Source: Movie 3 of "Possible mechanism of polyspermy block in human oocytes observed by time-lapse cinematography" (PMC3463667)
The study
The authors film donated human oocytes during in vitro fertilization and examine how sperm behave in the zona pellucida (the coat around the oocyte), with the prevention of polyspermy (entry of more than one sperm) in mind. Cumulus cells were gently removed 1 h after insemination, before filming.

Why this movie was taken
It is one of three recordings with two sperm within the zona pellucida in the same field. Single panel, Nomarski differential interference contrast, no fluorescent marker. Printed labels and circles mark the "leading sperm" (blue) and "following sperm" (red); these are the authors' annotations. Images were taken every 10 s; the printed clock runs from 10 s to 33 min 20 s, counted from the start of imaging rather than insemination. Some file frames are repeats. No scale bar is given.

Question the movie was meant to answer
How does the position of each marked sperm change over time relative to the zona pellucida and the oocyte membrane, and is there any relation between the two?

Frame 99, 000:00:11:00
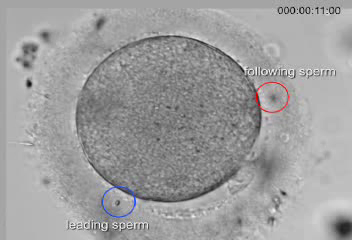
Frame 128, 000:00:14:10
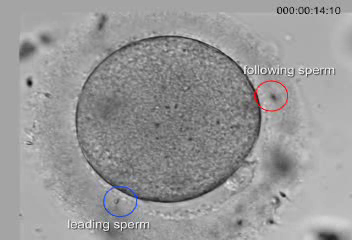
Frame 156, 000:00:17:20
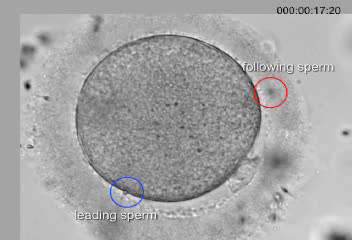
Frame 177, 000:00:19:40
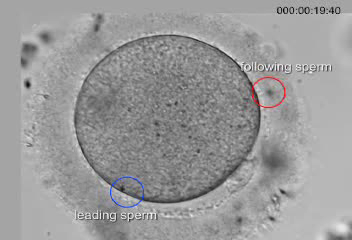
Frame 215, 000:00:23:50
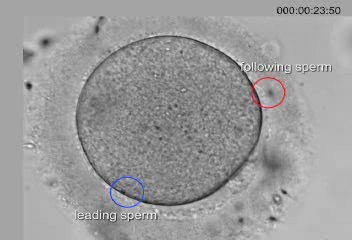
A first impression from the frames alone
The egg's rocking quiets at about the time the following sperm stops, which could mimic or explain the arrest. Seen: rocking and out-of-plane roll are frequent until about 17-18 min and slight afterwards, the same window in which the following sperm's approach levels off. Its last apparent gain comes as its head blurs and the polar body changes focus. Inference: some of the approach may be projection from the roll, ending when the roll ended. Alternatively, both changes share a cause, such as the leading sperm ceasing to push on the coat or a general fall in sperm thrust. The approach measured with a sharp head, about a quarter of the gap, is harder to explain this way than the later part.

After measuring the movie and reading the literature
Egg rolling distorts but does not create arrest
In one filmed human egg the large rolls ended at about 16-17 minutes, but after correcting for them with a mark on the egg coat the second sperm still advances and then stops at about 17-19 minutes, so rolling distorts the curve without faking the stop.

Two sperm are in the coat of a human egg. The authors say the second stopped when the first reached the egg membrane. The first-stage reader saw the egg's rocking quiet at about then and asked whether the stop could be a trick of viewing angle.

Limits first: this is one egg, one focal plane and one coat mark as roll gauge. A true 3D reconstruction cannot be made, and simpler measures disagree about timing.

The quieting is half right. Three abrupt out-of-plane rolls occur near 330, 540 and 980 s and none that large later. Everyday in-plane rocking does not change (median near 0.45 degrees per 10 s). The last roll begins before contact of the leading sperm, seen between 1010 and 1020 s. Quieting appears in 0 of 2 other movies.

Roll does contaminate the curve. The raw gap falls to 16 px by 10 min, widens to 17 as the head sharpens, then drops to 14 as it blurs. A passive mark on the coat moves out and in with it while the oocyte outline stays put, which argues against refocusing.

The reader set a test: does a steady advance to about 17 min, then a stop, remain after correction? Broadly yes, in 1 of 1 egg tested. The break moves from 590 s to 1070 s (95% 990-1130), with about 0.35-0.39 px/min before and nearly zero after. It stays at 1070-1090 s for every roll coefficient from 0.10 to 0.40, when the last roll is left out, and when the coefficient comes only from images away from the rolls or after 1100 s. None of 46 time-shifted placebo traces reproduced it. Azimuth against the coat also advances and stops, at 1060-1260 s.

Against this, a coefficient of 0.05 or less keeps the break near 600 s; position against nearby coat texture breaks at 640 s, and its combination with azimuth at 700 s. That measure still follows head blur, so I think it retains roll, but an earlier slowing is not excluded. Corrected advance is weakest at 570-940 s.

So roll gives roughly 15-30% of the approach and a third to two-thirds of the last gain, not the stop. In Fig 3, oocyte 2's final 2 um burst overlaps that roll and is probably partly projection (inference). The paper mentions no roll or correction. The claimed 10 s precision cannot be tested here. Why the egg rolls, and why the sperm stops, are untested. Sperm-driven egg rotation is known in mice. The useful part is a caution: penetration curves from a freely rolling egg need roll correction, ideally from a held egg with z-stacks.

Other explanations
1. The arrest is only projection that ended with the roll (reader's main suggestion). For: the last roll overlaps the last raw gain. Against: the advance and stop remain after correction, and after dropping the last roll altogether. 0.07.
2. Real radial advance nearly ended at about 10-12 min, before attachment. For: raw gap 590 s, local radial 640 s, combined local path 700 s; slope at 570-940 s depends on the coefficient. Against: break at 1070-1090 s for all coefficients of 0.10 or more, azimuth advance to at least 1060 s, orientation-matched gain of 2.2 px. 0.15.
3. Common cause (leading sperm stops pushing, or general loss of thrust). For: the last big roll is within 70 s of attachment. Against: small rocking unchanged; 0 of 2 other movies quiet; with 3 steps in 2,000 s, one within 50 s of attachment by chance is about p=0.15 (my estimate). Thrust not measured. 0.10. It can coexist with the best explanation.
4. Refocus rather than roll. Against: the mark moves sideways and returns; oocyte radius steady. 0.05.
5. Quieting from settling after cumulus removal or fewer loose cells striking the egg. Compatible, untested.

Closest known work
Nearest: PMC3463667 (opened, full): same recording and arrest. Left as new: the roll steps, their effect on the penetration curve, and an advance and stop that survive a one-mark correction with looser timing.
PMC5335560 (opened, passages): bound sperm rotate mouse eggs in vitro, with occasional reversals; a likely analogue of this movement, but no zona arrest or measurement bias in the passages read.
PMC12894720 (opened, passages): mouse zona-intact imaging finds a slow penetration block and faster fusion block, which bears on whether a fast zona block exists; no roll correction in the passages read.
PMC1712232 (abstract opening only): zona of fertilised human oocytes cannot be penetrated by sperm.

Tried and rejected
First ellipse script gave no output; one syntax error. First centring of Movies 2 and 4 failed on single frames and made false jumps; replaced by ring matching. Cumulative rotation replaced by all-pairs registration. Nearby coat texture as roll correction was judged inadequate because the gap still followed head sharpness; its earlier break is reported. Change-points in |rotation| not significant. Time-shifted placebo marks failed to reproduce the correction.

